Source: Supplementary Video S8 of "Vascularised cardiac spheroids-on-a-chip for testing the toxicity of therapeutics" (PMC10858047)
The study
The authors make spheroids from human iPSC-derived cardiomyocytes, human cardiac endothelial cells and human cardiac fibroblasts (4:2:1, 3800 cells each), embed them in fibrin gel with human endothelial cells (HUVECs) that form a vessel network in a PDMS microfluidic chip, and test how the tissue responds to drugs added through side channels.

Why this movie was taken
It belongs to the drug-test control series. After 10 days in the chip, the carrier alone (0.1% DMSO in medium, no drug) was put in the medium side channels. This recording is from 120 min after addition; companion movies show the chip before and 3 min after. It is a single bright-field view with a 10x objective and no fluorescent marker. The methods state filming at 60 frames per second; the playback speed of this file is not stated. No clock, scale bar or labels are visible in the frames shown, and the paper does not label individual structures in this view.

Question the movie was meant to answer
What contractile activity, if any, does the spheroid in the chip show 120 min after carrier addition, and at what rate?

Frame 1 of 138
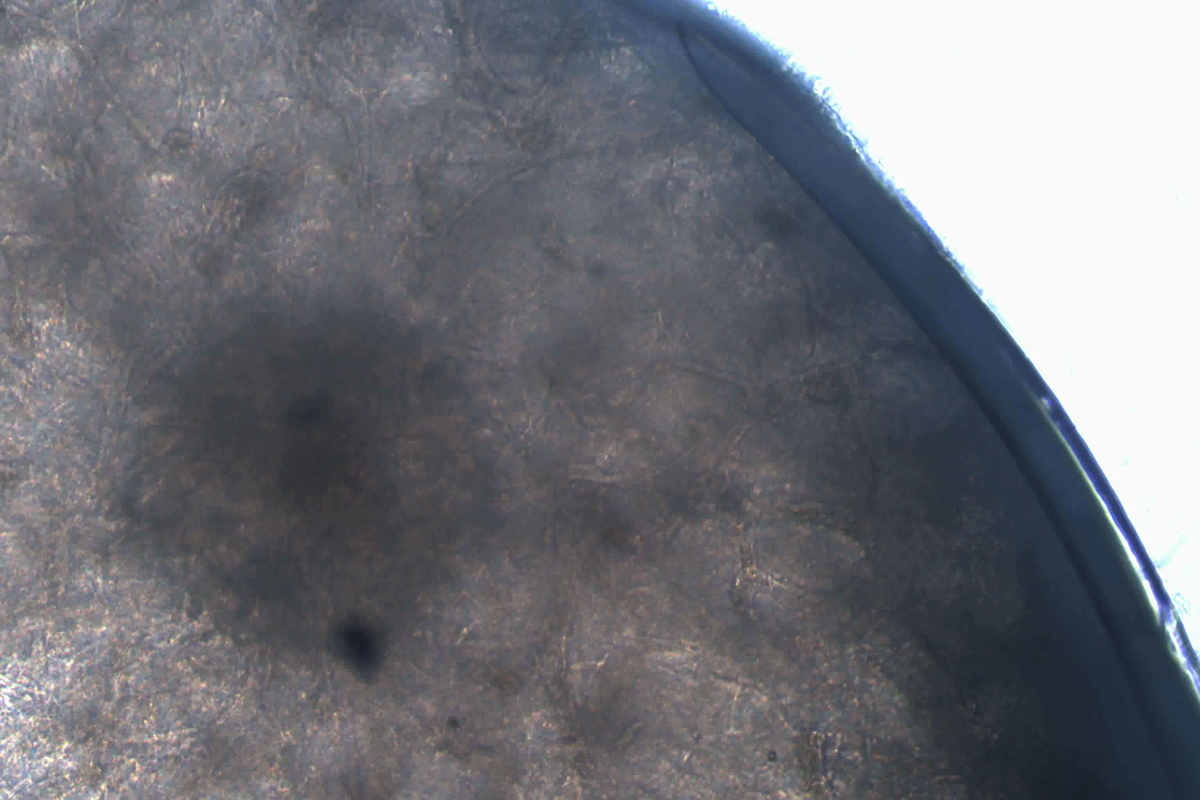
The tissue here is a small engineered piece of heart. The dense, diffuse shadow is probably the cardiac spheroid, where stacked iPSC-cardiomyocytes, cardiac endothelial cells and fibroblasts block the transmitted light. Around it, fine threads and curved outlines run through the gel, probably elongated endothelial cells or vessel segments and migrated fibroblasts in fibrin; without a marker I cannot tell them apart or say whether any vessel has an open lumen. The smooth curved border is probably the edge of the gel chamber, not tissue.

In cardiomyocytes of this kind, spontaneous depolarisation opens L-type calcium channels, calcium released from the sarcoplasmic reticulum engages the sarcomeres, and reuptake lets them relax. Gap junctions spread each action potential, so a coupled spheroid shortens as a unit and tugs on the fibrin and the cells attached to it. The experiment asks whether this beating is present, and at what rate, after 120 min with 0.1% DMSO alone, the baseline against which drug effects are judged.

At this moment the spheroid remains a compact mass with a blurred margin, embedded in a cell-filled gel with no obvious breakdown. One still cannot separate contracted from relaxed muscle, or beating from quiescent, so displacement in later frames must decide.

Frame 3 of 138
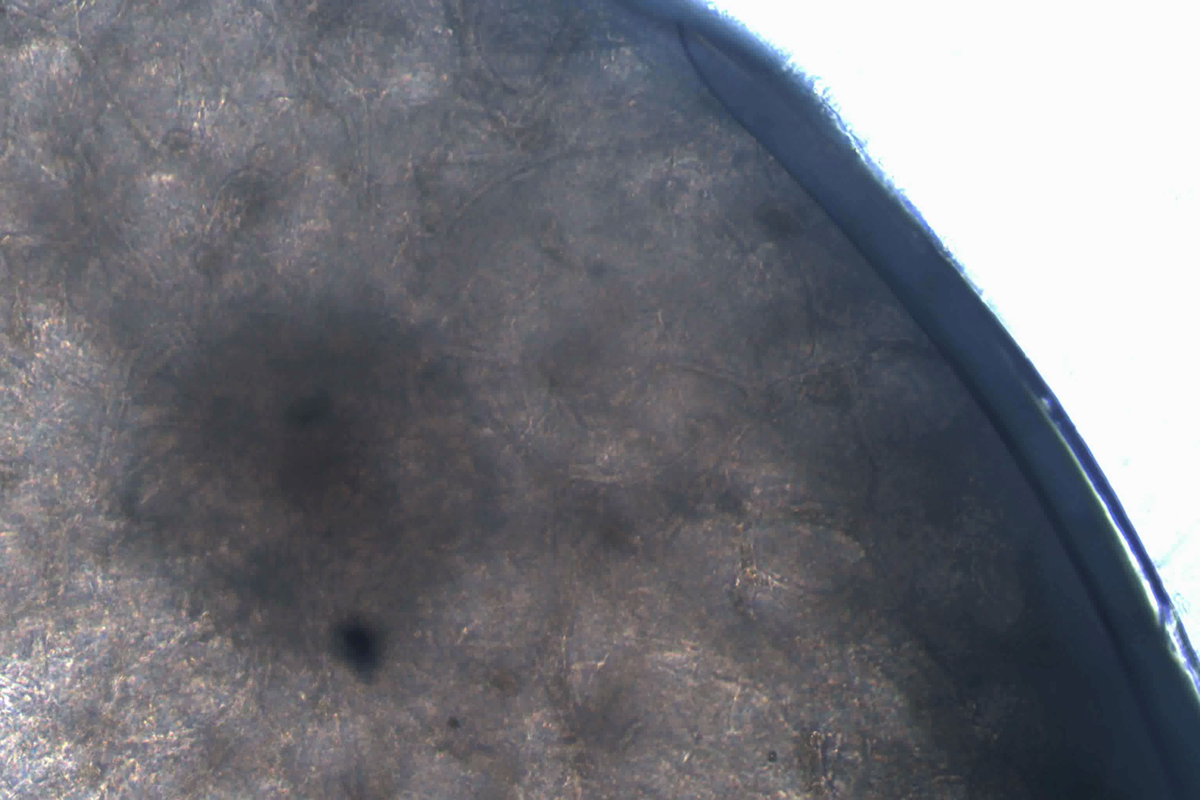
The spheroid is relaxing. Between frames 1 and 3 the fine texture on its flanks and the fibrin threads beside it shift slightly outward, while the chamber border does not share the step, so the pull of shortened muscle on the gel is easing. The movement is tiny, about 0.1% of the spheroid's width, and easy to mistake for flicker by eye.

The first frame therefore probably caught the tissue at or near the end of a contraction. In cardiomyocytes, calcium is then being pumped back into the sarcoplasmic reticulum and cross-bridges detach, so the stretched fibrin and attached cells can spring back. One partial step cannot yet separate a beat from a single settling movement, and it gives no rate. The time it took is also uncertain, because the playback speed is not stated.

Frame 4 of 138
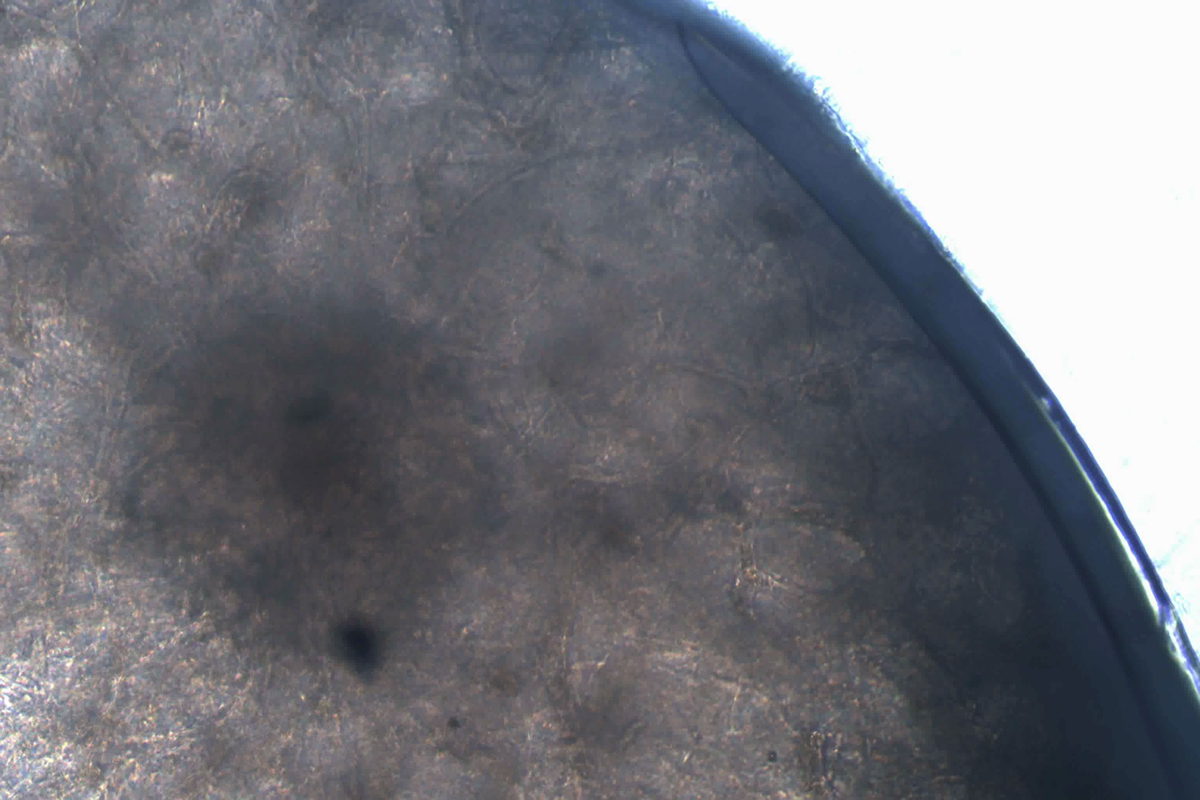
The spheroid continues to relax, and this is the larger step of the release. The flank texture and neighbouring threads move further outward, to about 0.25% of the spheroid's width from where they began, and the compact dark body at its margin eases away from the mass. Landmarks on different sides move away from the muscle in different directions, which fits recoil of a gel that had been drawn in and does not fit a slide of the whole chip.

The cardiomyocytes are probably in the falling phase of a twitch, with cytosolic calcium dropping and the elastic fibrin restoring their length. The spheroid is therefore mechanically active 120 min after the carrier was added. A repeat of the cycle is still needed before a rate can be assigned.

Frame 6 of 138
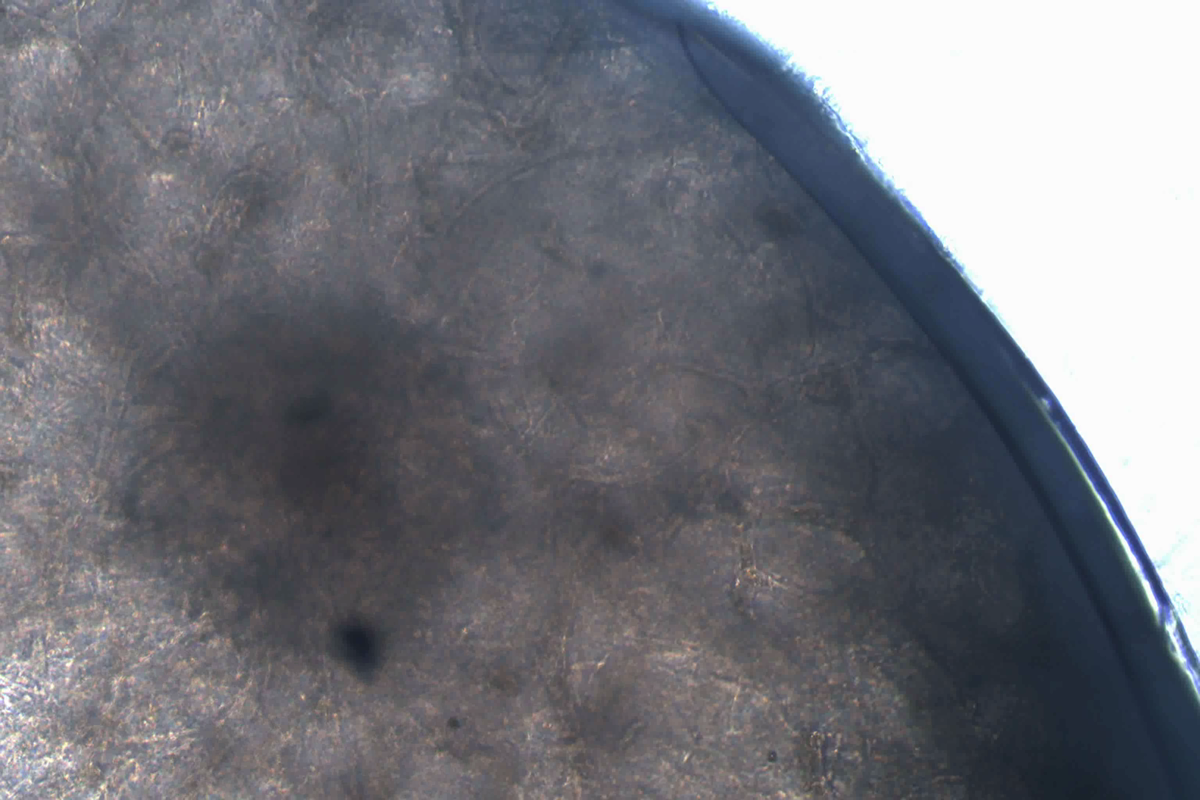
The spheroid has reached a relaxed pause. Its flank texture, compact dark body and the adjoining threads now stay near their outward positions, after the release that carried through to frames 4 and 5. The gel is neither being drawn in nor still springing back.

This is probably diastole. Cytosolic calcium is low, few cross-bridges are cycling, and fibrin elasticity holds the tissue at its resting size while the cells move toward their next spontaneous depolarisation. The pause fits a cycle of contraction and relaxation better than a one-off settling, but only a fresh inward pull would establish a beat.

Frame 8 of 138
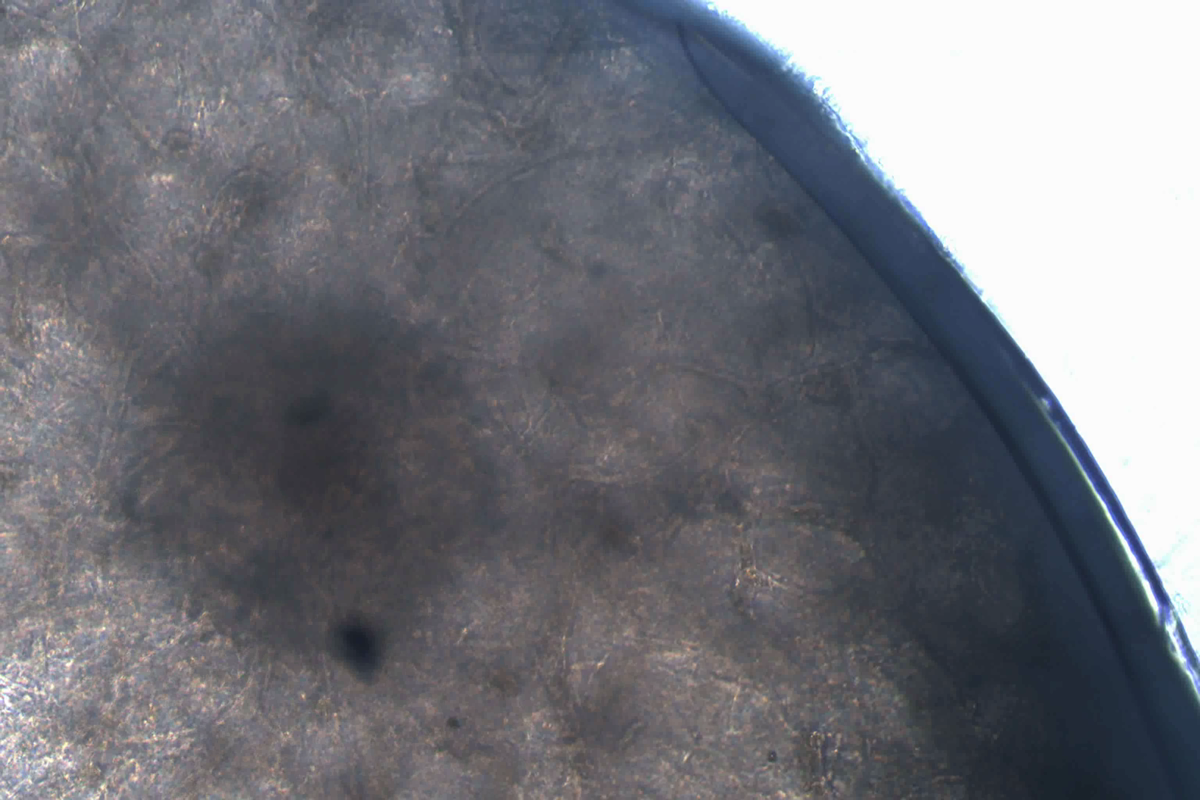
The spheroid contracts. Between frames 7 and 8 the flank texture and nearby fibrin threads jump back toward the mass, and the compact dark body moves inward, returning almost to their positions in frame 1. Texture on opposite flanks converges on the lower part of the spheroid while the chamber border stays still, so the muscle is pulling on its surroundings.

The shortening takes a single frame step, whereas the preceding release took about three. Fast shortening and slower relaxation are expected of a cardiac twitch, in which calcium release recruits cross-bridges together and reuptake is slower. The coordinated movement suggests that the cardiomyocytes are electrically coupled, although no voltage or calcium marker shows this. The fading and sharpening of the flank streaks accompanies the movement, so it is not only image rendering.

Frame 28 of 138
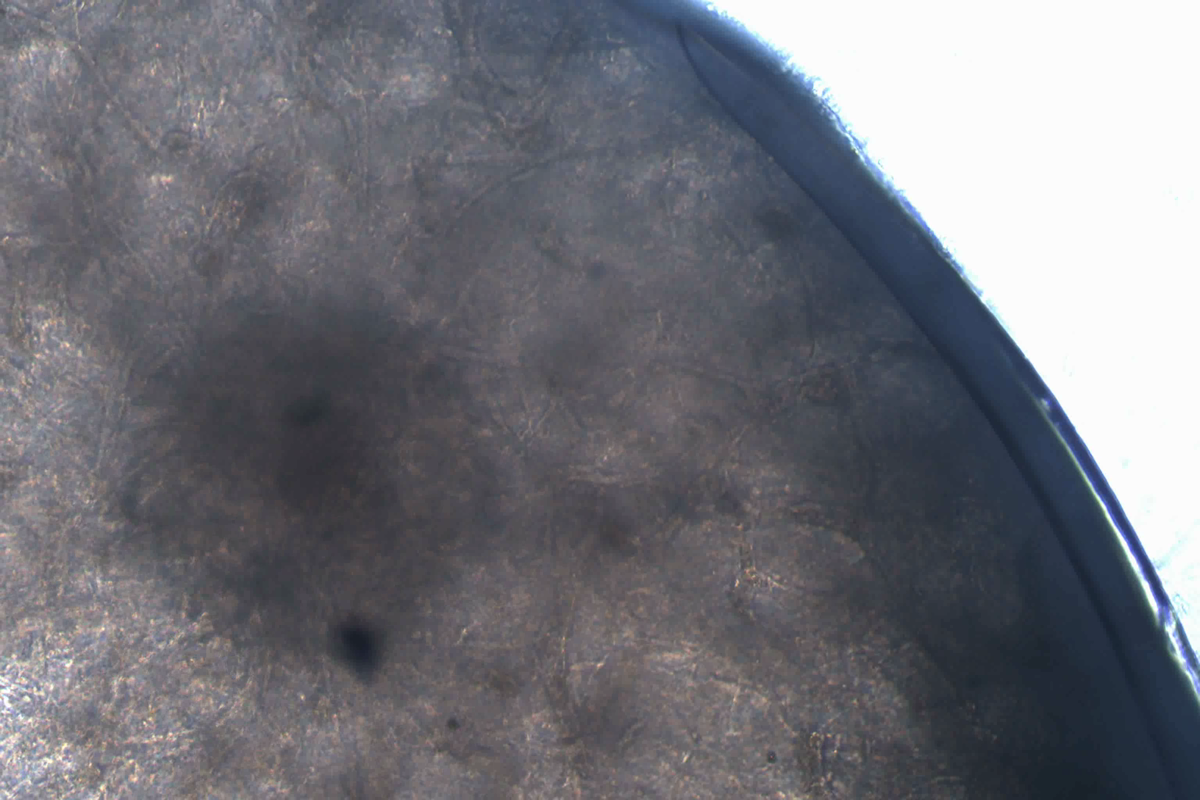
The spheroid is beating regularly. After relaxing from the contraction at frame 8, it shortens again at about frames 14, 20 and 27, and at frame 28 it has only begun to relax. Each time the flanks and threads are drawn in together, and the compact dark body is pulled toward the mass, with a movement of about 0.25% of the spheroid's width at the most mobile flank.

The cycle length is 6 to 7 frames. If 60 frames per second were preserved, this would be about 9 beats per second, which is not plausible: iPSC-cardiomyocyte spheroids elsewhere beat spontaneously at 0.33 to 1.26 Hz (PMC12900431) or around 2 Hz at 10 days (PMC7033479). About one frame in four also nearly repeats the one before it, so the file does not keep the camera's timing. The rhythm is real, but its rate can be given only per frame.

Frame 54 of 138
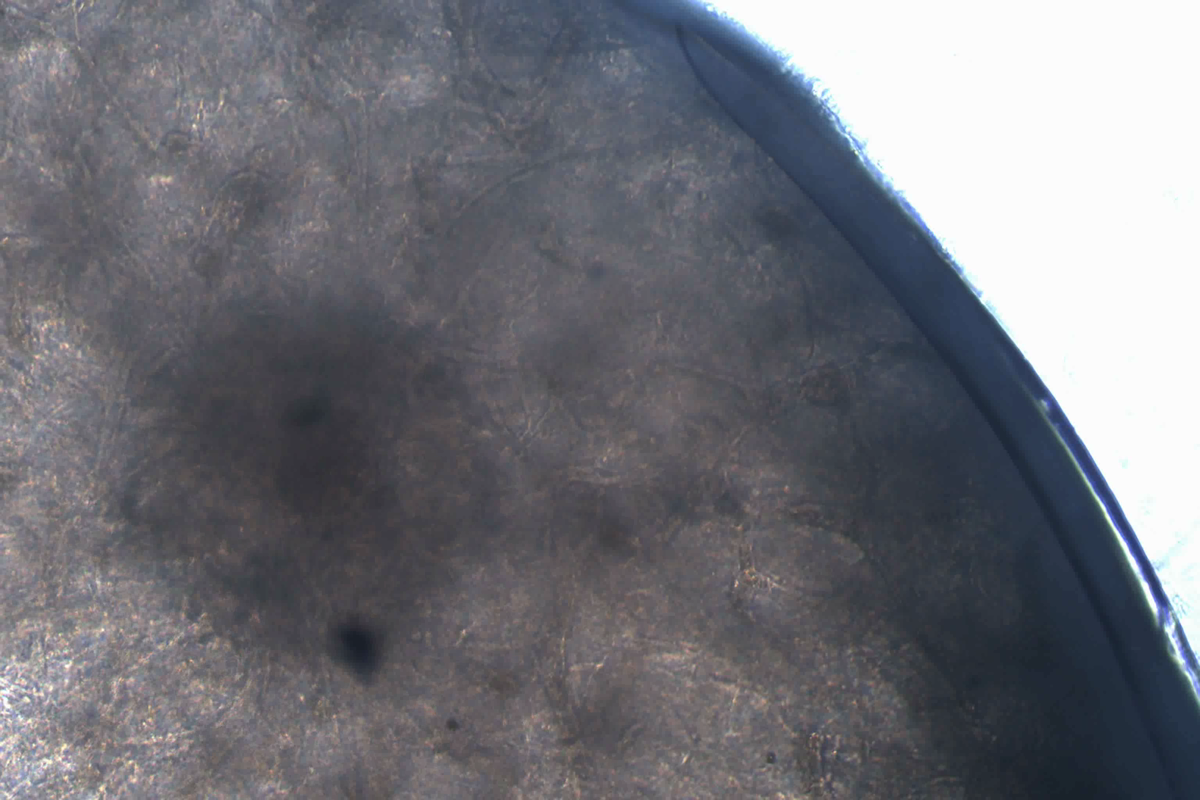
The spheroid keeps beating at the same pace. Four more contractions occur at about frames 34, 40, 46 and 53, again 6 to 7 frames apart and of similar size, and frame 54 finds the muscle still largely shortened. The texture that fades and sharpens over the mass does so in step with this inward and outward movement, so it partly reports the beat and is not merely compression.

Even spacing and even strength suggest one dominant pacemaker region whose action potentials capture the whole spheroid, with enough recovery between beats for sodium and calcium channels to become available again. The pull reaches into the surrounding gel and weakens with distance from the muscle, as expected when force passes through a cell-filled elastic matrix. No dropped beat or alternation of strong and weak beats stands out here.

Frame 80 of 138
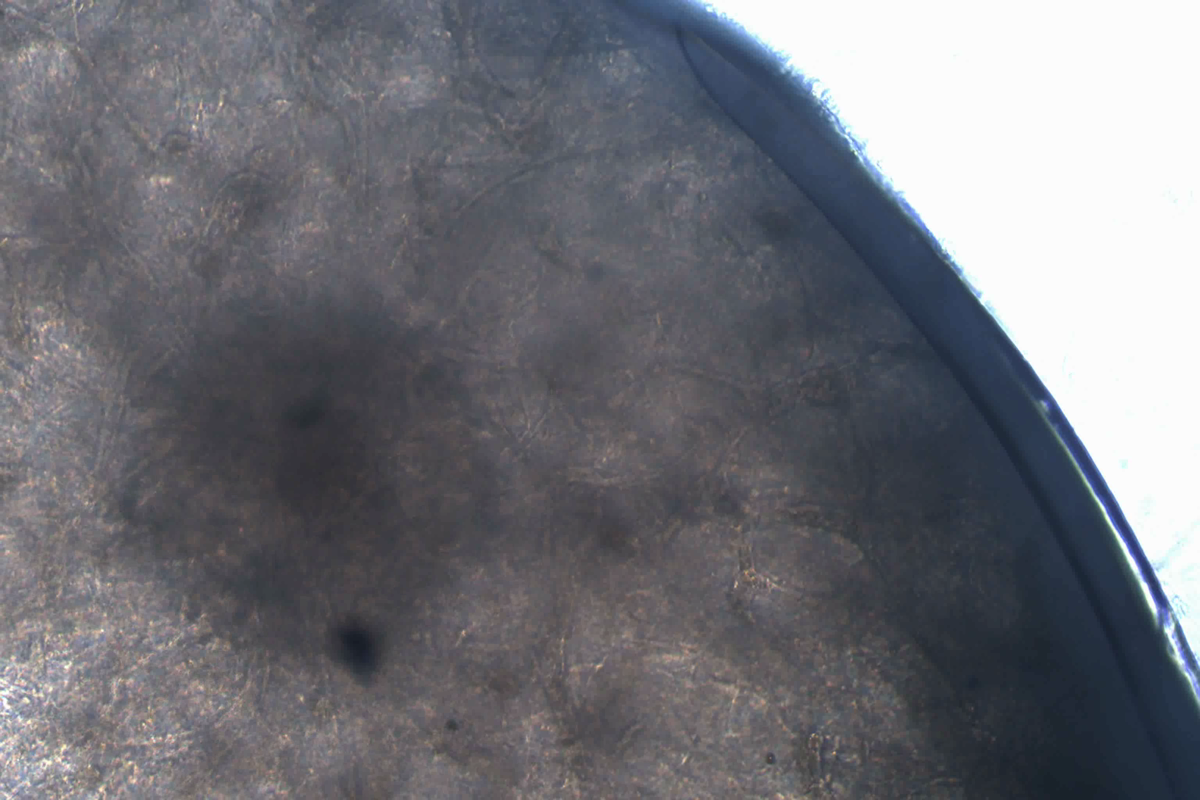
The spheroid continues its steady rhythm, with contractions at about frames 59, 66, 73 and 78, and is held short at frame 80. Each beat still draws the flanks and adjoining threads toward the mass, then lets them return to nearly the same relaxed position relative to the chamber. The complete return argues against a developing contracture, because muscle with calcium trapped in its cytosol would stay partly shortened.

A slow shift of tissue and chamber border together is superimposed on the beats, probably from stage or chip drift. It is steady and one-way, unlike the repeated local pull of the muscle.

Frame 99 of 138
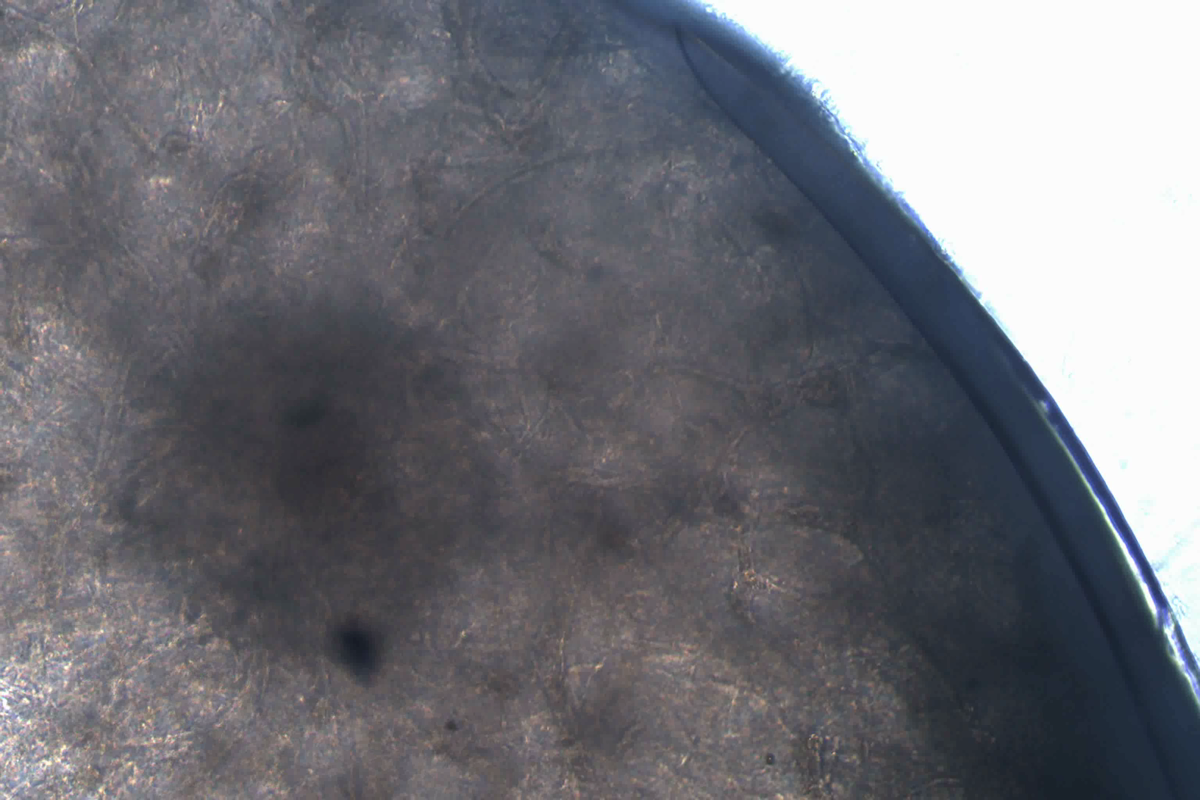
The spheroid beats three more times, at about frames 85, 92 and 99, and frame 99 catches it just after a fast inward pull. The interval remains close to 7 frames, and the strength is unchanged, at about 0.25% of the spheroid's width at the most mobile flank. The compact dark body again moves a smaller distance toward the mass, so it is mechanically linked to the beating tissue or to the gel it pulls.

Between contractions the muscle spends roughly 60% of each cycle near its relaxed length. That leaves time for calcium to be removed and the next action potential to start from recovered cells. The coarse timing, only a few distinct images per beat, cannot resolve small beat-to-beat variation.

